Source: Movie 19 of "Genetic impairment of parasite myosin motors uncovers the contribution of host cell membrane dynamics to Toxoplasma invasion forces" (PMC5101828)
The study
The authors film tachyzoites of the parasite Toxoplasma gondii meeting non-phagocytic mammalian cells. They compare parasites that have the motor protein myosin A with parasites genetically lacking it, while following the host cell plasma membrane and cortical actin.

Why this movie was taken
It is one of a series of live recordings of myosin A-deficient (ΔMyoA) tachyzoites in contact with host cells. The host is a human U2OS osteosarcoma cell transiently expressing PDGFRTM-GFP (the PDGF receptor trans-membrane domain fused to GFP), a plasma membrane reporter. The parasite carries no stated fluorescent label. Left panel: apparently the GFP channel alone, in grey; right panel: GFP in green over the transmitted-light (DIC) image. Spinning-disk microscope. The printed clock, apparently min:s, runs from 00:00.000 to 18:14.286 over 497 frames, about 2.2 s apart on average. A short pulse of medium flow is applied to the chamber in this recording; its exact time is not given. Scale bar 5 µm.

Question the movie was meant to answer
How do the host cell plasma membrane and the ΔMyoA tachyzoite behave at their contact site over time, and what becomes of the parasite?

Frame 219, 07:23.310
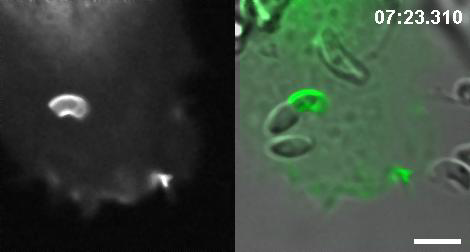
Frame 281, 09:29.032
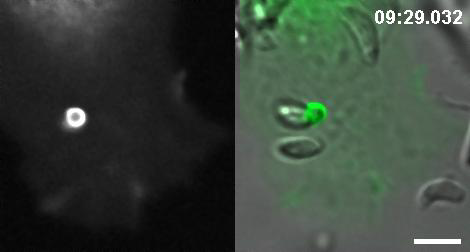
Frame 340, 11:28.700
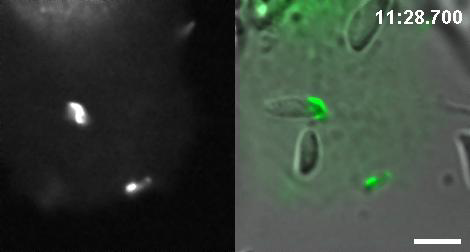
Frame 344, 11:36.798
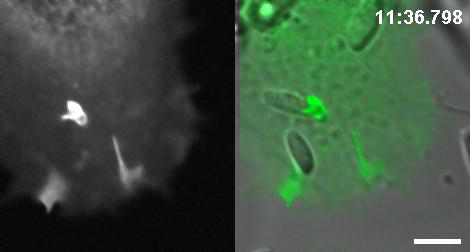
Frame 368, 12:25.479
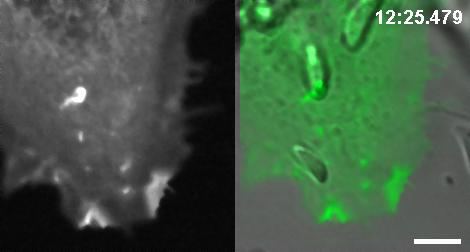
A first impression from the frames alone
The anchored parasite repeats a two-step cycle: a flat half-turn, then an over-the-top flip that returns it to its starting heading. Seen: the body sweeps flat until it points one way (frame 270), then rears and lands pointing the opposite way (281-284). It sweeps round to the first heading again (312), stands end-on (326) and falls back to the second heading (340). The two rearings are about 100 s apart. A third cycle has the opposite sweep sense: a slow swing of roughly 180 degrees from 368 to 428, then an end-on flip between 440 and 454. My notes counted this as more than two turns in one direction, but a flip through vertical does not by itself add a turn in the plane. Inference: for a rigid body, a half-turn about the vertical followed by a half-turn about the transverse axis equals a 180 degree roll about its long axis. Each cycle could therefore twist the membrane neck axially by half a turn, which could explain why the sleeve becomes overlapping loops and then an S-shaped knot after two cycles. Established knowledge, from memory: helical gliding of tachyzoites has been described as a two-phase twist and flip, and twisting of the body has been linked to sealing of the vacuole in normal invasion. Seeing this programme without MyoA, in a stalled parasite, would mean the roll-and-flip module can run without productive traction.

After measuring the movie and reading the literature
Trapped parasite swivels around its host-membrane anchor
In one movie, a Toxoplasma tachyzoite lacking myosin A, with its front end caught in host cell membrane, swung around that anchor, reared up twice and then swung back, but it did not follow a fixed flat-turn-and-flip cycle, and neither its roll about its long axis nor the force moving it could be measured.

Two things the claim needs could not be tested: whether the parasite rolls about its long axis, and what moves it. The movie has no body marker and no inhibited or dead control. Everything below concerns one parasite.

A Toxoplasma tachyzoite lacking myosin A sits on a U2OS cell with its front end caught in a bright sleeve of host membrane. The reader saw its free rear end repeat a flat half-turn and a flip over the top, and suggested that the roll-and-flip programme of helical gliding was running without MyoA.

The two rearings are real. I marked the tip of the body against the GFP centroid. The projected length drops from about 47 pixels to 17.5 at frame 278 and 8.5 at frame 327, about 99 s apart. Each time the body goes from pointing right to pointing left.

The cycle is weaker than described. In the first rearing the tip passes along the upper side and continues the counter-clockwise turn. The second leans the same way but is too near end-on to be sure, so the total of about 2.4 turns is provisional. Before the first rearing, frames 157 to 270, the body turned flat through 0.85 of a turn, crossing most of the sector it later reared over. The rearings last roughly 20 and 45 s. The proposed third cycle turns the other way, beside a shrunken membrane knob, and ends in a flip of about 10 s.

A half-turn plus a flip equals a 180 degree roll only if the body has no spin of its own. Sleeve shapes in successive turns match directly slightly better than mirrored in 7 of 7 pairs, but by only 0.01 to 0.03. That leans against inversion without deciding it.

The cycle appears in 0 of 5 other movies, mostly from sampled frames. In one, Movie 17, a trapped parasite swings in the opposite image sense. In the main movie a parasite without a bright sleeve also changes heading. The neighbour is not touching at the first rearing. Flow is not excluded: one of the background regions was busier at that moment, another was quiet.

The source paper already shows this movement. It says the membrane tunnel rotates, bends and moves the parasite around, and Fig. 7c draws a circular counter-clockwise arrow at 09:22.981, the moment of the first rearing. Helical gliding with roll and flip is described for free parasites, with the apex lifting.

The best reading is irregular swivelling about a mobile membrane tether, already illustrated by the authors; only the measurements are added. Host tunnel, residual parasite motor and fluid remain open as the driver.

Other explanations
For the drive (untested in all cases):
1. Residual parasite motility by another motor. For: sustained one-sense turning; other parasites in the field also reorient. Against: reversal here, opposite image sense in Movie 17; no inhibitor or dead control. About 30%.
2. The stated roll-and-flip programme (a special case of 1). For: published helical gliding combines a 180 deg roll in an arc with a lift and flip (PMC3906025); two rearings about 99 s apart. Against: 0.85 turn flat beforehand, third event reversed and brief, posterior rather than apex lifts, sleeve test leans slightly against inversion. About 5%.
3. Passive swivel, thermal or flow. For: parasites drift through the field, a flow pulse was applied, frame difference in the lower-right box rises to 9.2 and 8.6 at 277-278 (median 3.7), coincident with rearing 1; a drifting parasite lies there, but flow is not excluded. The 441-447 flip fits passive motion. Against: right-edge box stays at 1.7-2.6 during rearing 1 (median 2.9); both rearings are slow. About 20%.
4. Pushing by the neighbour. For: contact in many frames of 225-267 and 289-323. Against: a gap at 270-280, when rearing 1 occurs. About 5% as main cause.
Axial twisting of the neck by half a turn per cycle: valid geometry only for a rigid body without independent spin; untested. Collapse of the sleeve as the apex disengages could give loops without twist (inference).

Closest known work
Nearest: PMC5101828 (source; opened). Same recording; rotation of tunnel and zoite shown and given a host cause. Left as new: only numbers (two rearings 99 s apart, turn total, later reversal) for one parasite.
PMC3906025 (opened at passages): helical gliding as a clockwise arc with 180 deg rotation about the long axis, then apex lift and flip; twirling is posterior-tethered and clockwise. Same: arc plus flip. Differs: free parasites; here the apex is trapped and the posterior moves.
PMC11631758 (opened at passages): twirling, patch, pendulum and rolling gliding; one cell can switch modes. Differs: not trapped in host membrane.
PMC5242020 (opened at passages): myoA knockout parasites still glide, about 7 um trajectories. Differs: not trapped.
PMC7340009 (review, opened at passages): nothing on twisting returned. The report that body twisting closes the vacuole was not located; a recalled lead only.

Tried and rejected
Strict two-step cycle: rejected by azimuth and length tracking. Neighbour contact as trigger of rearing 1: rejected, gap visible. Roll from sleeve shape: direct beats mirror in 7 of 7 but by 0.01-0.03, undecided. Flow from frame differences: right edge quiet, lower-right box raised at 277-278, so flow not excluded. Could not be run: roll marker, parasite-actin or MyoC inhibition, dead tethered parasites, trapped MyoA+ control. Tips are hand-read because the neighbour touches the body; the upper parasite and Movie 17 were judged by eye, not tracked.

